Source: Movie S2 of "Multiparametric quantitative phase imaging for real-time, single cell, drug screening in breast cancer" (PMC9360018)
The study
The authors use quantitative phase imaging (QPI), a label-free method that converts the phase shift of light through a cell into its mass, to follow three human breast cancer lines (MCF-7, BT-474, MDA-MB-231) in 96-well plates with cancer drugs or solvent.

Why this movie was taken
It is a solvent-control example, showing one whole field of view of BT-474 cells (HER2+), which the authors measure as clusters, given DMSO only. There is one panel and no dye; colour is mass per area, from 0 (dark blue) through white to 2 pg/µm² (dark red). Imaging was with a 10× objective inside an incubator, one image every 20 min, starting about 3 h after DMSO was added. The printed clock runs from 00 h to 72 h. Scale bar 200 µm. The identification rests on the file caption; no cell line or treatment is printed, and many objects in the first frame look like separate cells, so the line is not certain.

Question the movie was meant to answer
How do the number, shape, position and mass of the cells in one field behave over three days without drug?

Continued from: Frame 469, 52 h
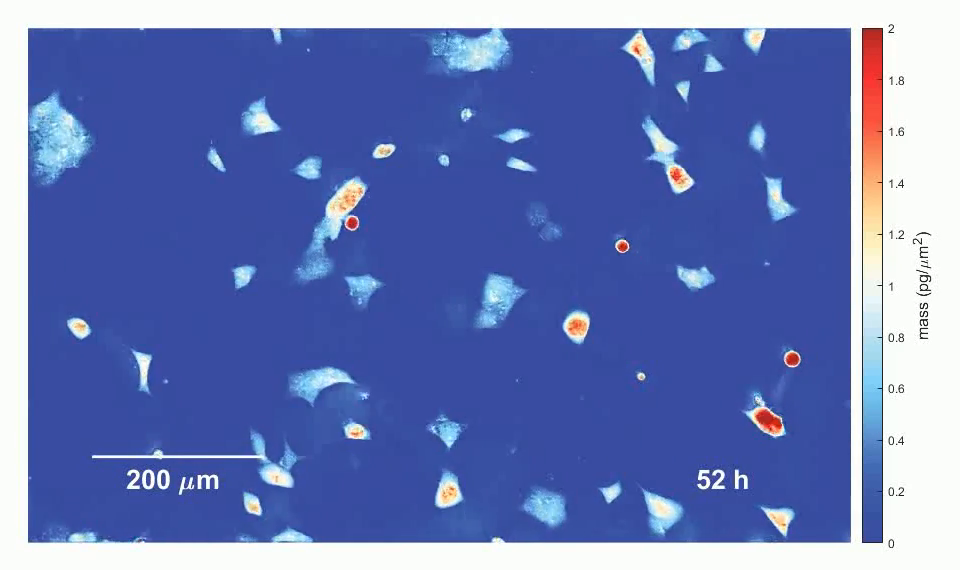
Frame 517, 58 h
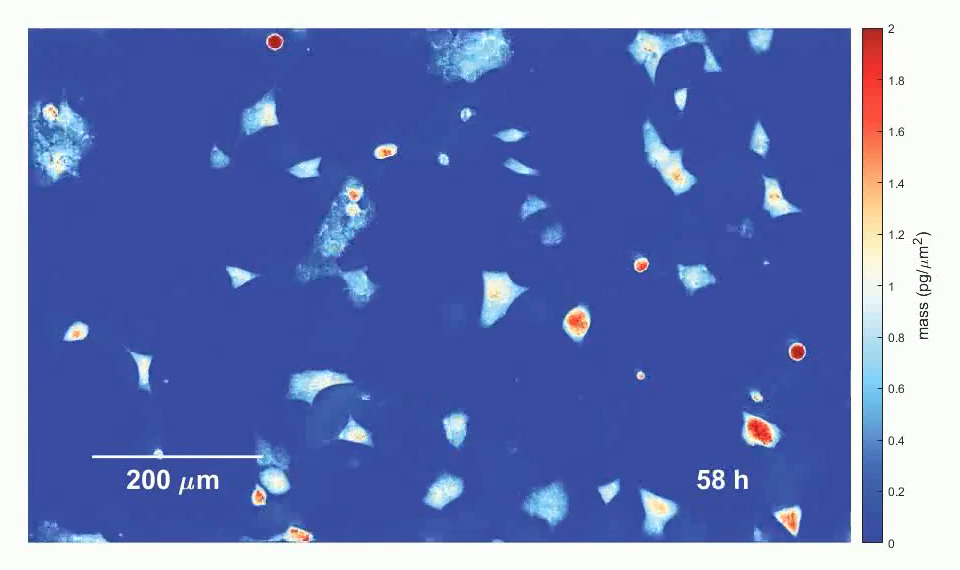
The cells continue to round and respread one at a time, and most of these episodes include a visible split. Near the bottom centre, the flat angular cell contracts at 53–54 h, is a ball through 55–56 h, is pinched into two lobes at 56 h, elongates at 57 h and is one thin patch by 58 h. That is the shape and pace of mitosis and cytokinesis, with the daughters probably lying side by side in the patch. The lower-left ball, round from about 53 h, becomes two separate bodies at 54–55 h, then closes into one dense body that stays round for about two hours before it flattens against its neighbour, so respreading can lag well behind division.

The cohesive groups contain dividing cells too. In the central strip, the ball of 52 h becomes two small dense bodies at 53 h and then blends into its neighbours; another ball at 56–57 h gives way to dense spots by 57–58 h. In the left-edge sheet, one ball becomes a pair at 53 h and another leaves small spots at 54 h while the rest stays flat, so single cells divide there without the whole sheet contracting.

At the upper right, two dense cells flatten and join neighbours. The blebbing cell near the lower right remains intact, weakening early death. In the centre, the two faint bodies left by the 31 h division move apart by about 57 h, so both daughters inherited the very flat form.

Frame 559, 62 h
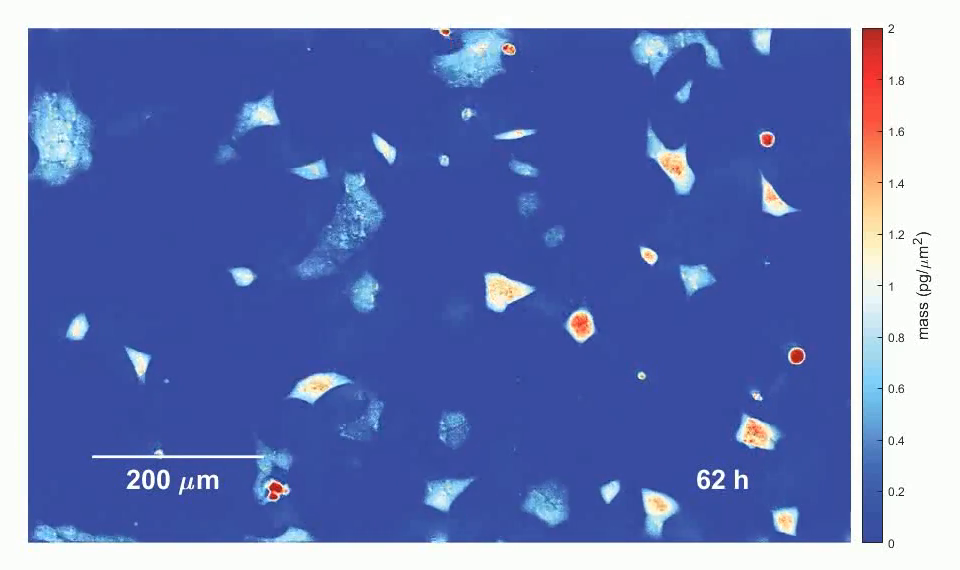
The cells keep rounding and respreading, and one event shows that an apparently single patch can hide several cells. At the centre, the lower part of a spread patch becomes a dense ball within the first hour while its upper part stays flat, so at least two cells lay there. The ball forms two irregular dense bodies at 59 h and blends into one triangular patch by 60 h. Daughters that readhere among neighbours simply stop being resolvable, so a patch closing up is weak evidence for a failed furrow.

The left-edge sheet shows a similar ball, then dense spots, then flattening, which fits mitosis inside it. At the lower left, two neighbours merge and a ball forms there by 61 h, stays round for about an hour and becomes lobed at 62 h, probably by division. At the upper right, a spread cell has just rounded.

The central patch is also gaining mass: its summed reading rises from about 1,250 pg at 54 h to almost 1,700 pg near 61 h over a slightly smaller footprint, though part of this may be flat cells becoming thick enough to measure fully.

The top cluster keeps one or two small dense bodies at its margin for about four hours, perhaps a dying cell. A thin cell below centre-left, compact since it split at 38 h, spreads to about 0.4 pg/µm². The paired body right of centre stays compact.

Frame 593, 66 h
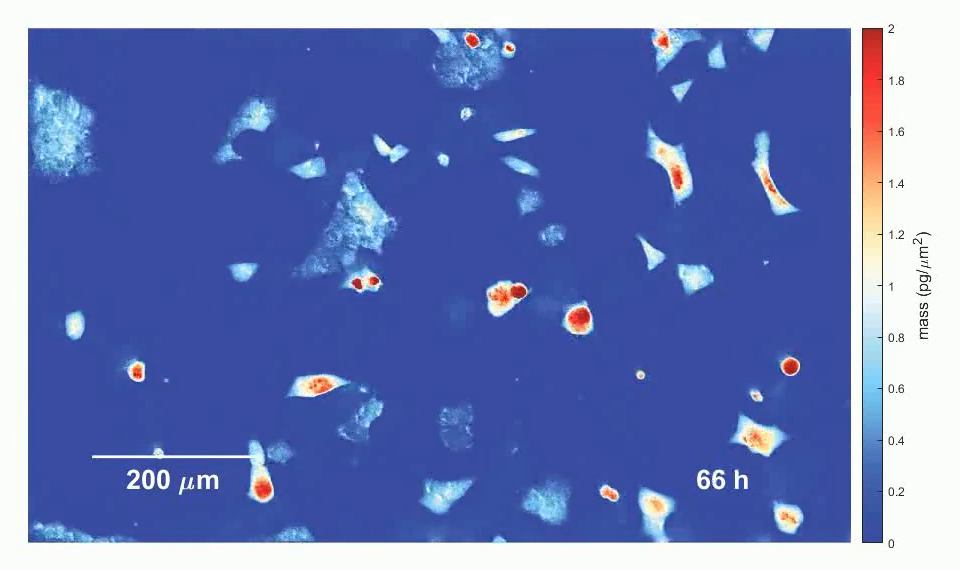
The cells go through many probable divisions, several inside compact groups. Right of centre, one part of the long-standing paired body is a distinct ball by 64 h while the rest stays spread, so a daughter of the 07 h division is probably entering mitosis again nearly two and a half days later. The central triangular patch likewise produces a ball at its tip by 66 h. Such cohesive groups fit clustered BT-474 growth.

On the crescent-shaped pair below centre-left, a ball at 63 h becomes two dense bodies at 64 h and blends in. Just below the central strip, a flat cell rounds after 65 h and forms two dense bodies by 66 h, a pace that fits mitotic rounding and cytokinesis. In the upper-right group, one ball becomes two at 65 h, then blends in. The rounded cell near the upper right gives two touching bodies by 64 h and respreads against its neighbour. Two isolated balls also form paired bodies before closing up; failed cytokinesis is possible there but not required.

Older divisions become visible. Near the bottom centre, the thin patch left by the pinch of 56 h shows a clear seam and is two flat blocks by 64–65 h, so that division succeeded. In the upper centre-left, a spindle becomes two-lobed without rounding and starts to part, fitting daughters of the split seen in the upper centre at 47 h.

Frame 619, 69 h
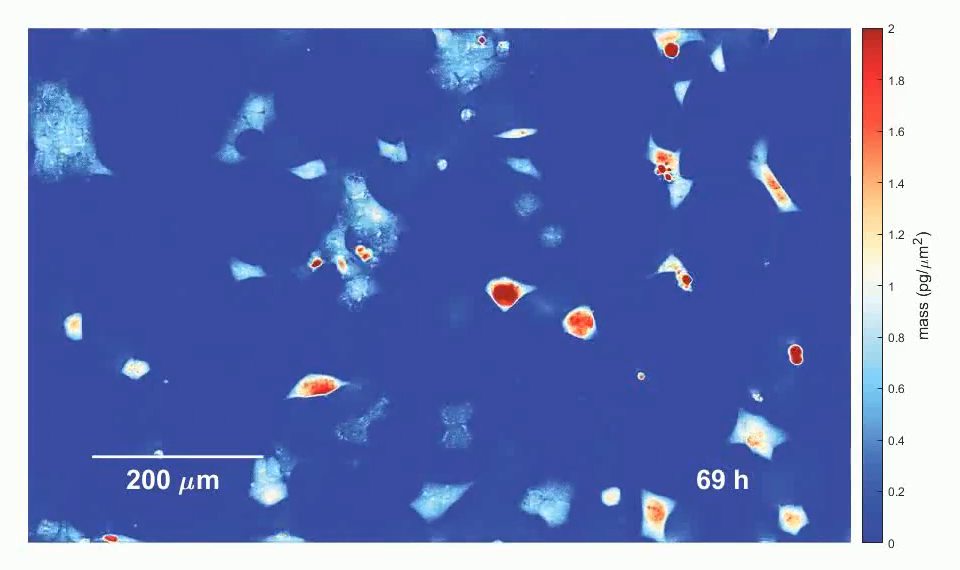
The cells are dividing in many places, and the best cases show two distinct bodies before they settle among neighbours. At the lower left, a thin neighbour of the dense cell near the edge rounds within half an hour, becomes two dense bodies by 67 h, and both flatten soon after. In the central strip, two cells become balls at about 68.5 h; by 69 h one has split into a touching pair, and the other is probably replaced by two bodies some 30 µm apart. At the right edge, a long-standing ball pinches into two lobes at 68 h, fitting cytokinesis.

The pair below the strip respreads and joins it, and a dense ball in the top cluster splits, then blends in by about 67.5 h. Daughters readhering to neighbours thicken or widen islands, and so hide rising cell number.

The central patch, with its tip ball of 66 h, forms another ball on its other side, which breaks up before the whole patch pulls in by 68.5 h; this supports several cells sharing actomyosin tension. The paired body right of centre stays dense beside it.

At the upper right, one ball becomes two by 68 h and four small bodies by 69 h, as two touching cells dividing or blebbing together would. The group above shows several small dense bodies that sit at its edge, so division or early death there is unsettled.

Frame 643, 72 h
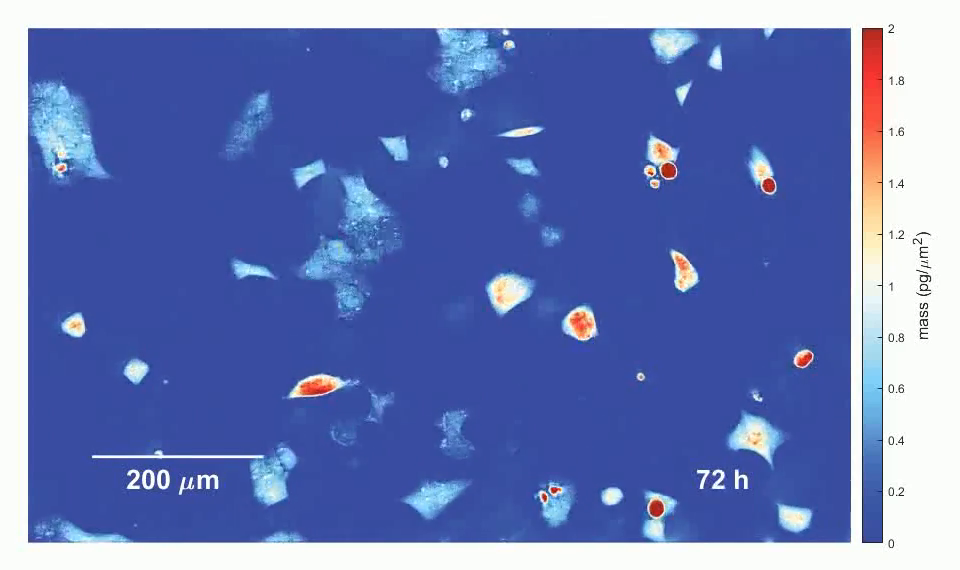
The cells end the movie still dividing, and one old division is now seen to be complete. Below centre-left, the very thin two-lobed cell beside the dense crescent loses its connecting strand by about 70 h and its halves crawl apart. This cell split at 38 h and then stayed compact for about twenty hours, so its daughters kept touching, or stayed bridged, for more than a day before they finally parted.

The central patch becomes two balls soon after 69 h; its right part flattens while the left ball gives two dense bodies, then all spreads to about 1.1 pg/µm² by 71–72 h. The paired body beside it and the central strip each form one ball, which breaks into smaller bodies and blends in within about two hours. Mitosis in adherent neighbours explains this best, although the daughters remain unresolved. Below, a flat patch rounds in one part and shows a pair by 72 h.

In the upper-right group, small dense bodies persist outside the main cell, probably apoptotic fragments, so some cells are lost as well. Overall, without drug, covered area has grown by about 70% and summed mass by roughly half since 00 h, while separate objects have fallen from about 70 to 45. The population is growing, slowly, by building islands rather than by adding single cells.

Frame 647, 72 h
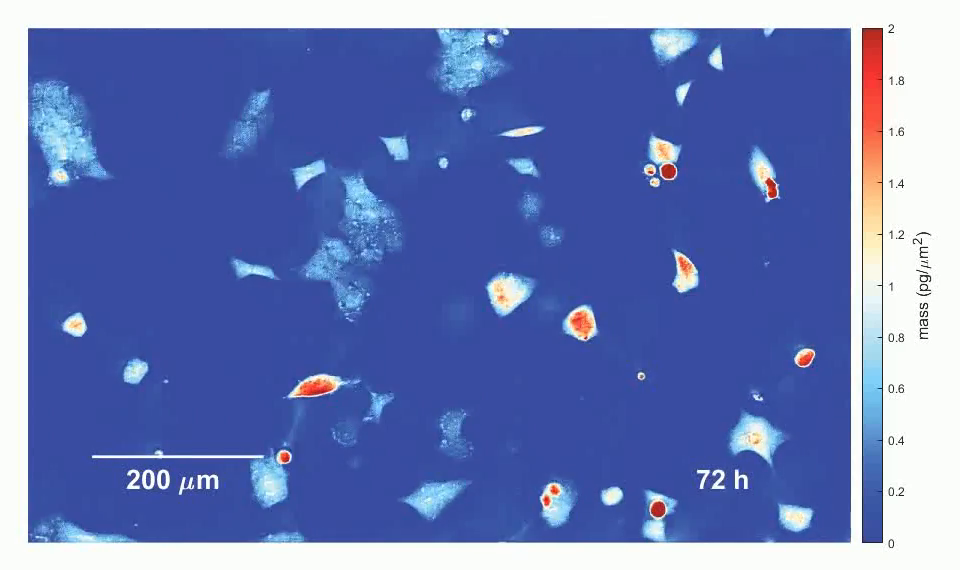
The cells are still entering and leaving the rounded state when the movie ends. Beside the flat patch at the lower left, a thin lobe near 0.5–0.6 pg/µm² becomes a compact ball near 2 pg/µm², probably within one 20 min imaging step. Cortical actomyosin tension pulling an existing cell into a smaller footprint explains this better than growth. Mitotic entry is likely, but division is not seen. A faint strand toward the dense spindle above could be a retraction fibre.

At the upper right, the ball against a spindle-shaped cell becomes elongated and lobed, as cytokinesis or blebbing would make it. The two dense bodies near the bottom centre become more regular but do not spread, so they could be daughters before readhesion. The left-edge sheet's dense spot fades to about 1.2 pg/µm² as it probably respreads among its neighbours. Two other balls, one upper right and one bottom right, stay unchanged, and their fate remains open.

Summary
Breast cancer cells in solvent alone divide throughout the three days, but their daughters mostly press together and join islands instead of scattering. Cells round by cortical actomyosin tension, usually for about an hour or more, show two dense bodies for one or two images, then close up and respread. The first such sequence is at 02–03 h, and three more follow at 05–07 h; one of these leaves a compact pair right of centre that looks like a single dense cell for days. Others come at 14 h and 21–25 h, then in bursts near 36–41 h and 44–48 h, and frequently after that, many inside the left-edge sheet and the central strip. Several pairs that looked fused later part: the upper-right pair of 22 h by 28–30 h, the 34 h pair at about 42 h, the faint central cell of 31 h by 57 h, and the cell of 38 h below centre-left at about 70 h. By 72 h fewer isolated cells remain, islands are larger, and free surface persists.

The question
The movie answers most of it. Shape is clear: cells repeatedly round, split, flatten and rejoin. Position is fairly clear: many cells and groups stay within tens of micrometres of their start while islands assemble around them. Number is hidden: separate objects fall from about 70 to 45 while divisions continue, so objects are not cells. Mass rises: covered area grows by about 70% and summed mass from about 23.5 to 35 ng, mostly between 12 and 42 h, and the field without its margins also gains about half. The figure depends on the density cut-off, because dense cells are clipped at 2 pg/µm² and flat cells are under-read. By the same sum, the authors' untreated MCF-7 field grows about 3.5-fold in 62 h and their MDA-MB-231 field about 7-fold in 72 h, so this field grows slowly. It looks unlike either of them and like the authors' single BT-474 cluster (Supplementary Movie S5), which supports the caption without proving the line.

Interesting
First, closing up after a split is probably normal division with strong cell–cell adhesion. In Supplementary Movie S5 an untreated BT-474 object becomes two balls and then one compact body, and here several rejoined pairs later separate. In other cells, mitotic cells weaken matrix adhesion and strengthen adhesion to neighbours (PMC10104879). I am fairly confident for the pairs that part; failed cytokinesis remains possible elsewhere. Histone and membrane reporters would distinguish two daughters from one binucleate cell.

Second, very flat cells appear to be under-measured. The faint central cell reads about 200 pg when flat and about 450 pg as a ball less than an hour later, and its daughters return to about 200 pg each. Growth is far too slow for this, so thin islands may hold more mass than shown. Weighing the same cells before and after gentle detachment, or with a second mass method, would test it.

Third, islands end in two forms: compact groups at centre and right, and broad sheets near 0.5 pg/µm² at left and top. The pair right of centre goes from about 630 pg at 8 h to about 1,400 pg at 69 h, and the central patch from about 850 pg at 31 h to about 1,600 pg at 70 h over a similar footprint. The difference is clear, its cause a guess: adhesion, contractility or clone. E-cadherin, HER2 and phospho-myosin staining plus STR typing would test it.

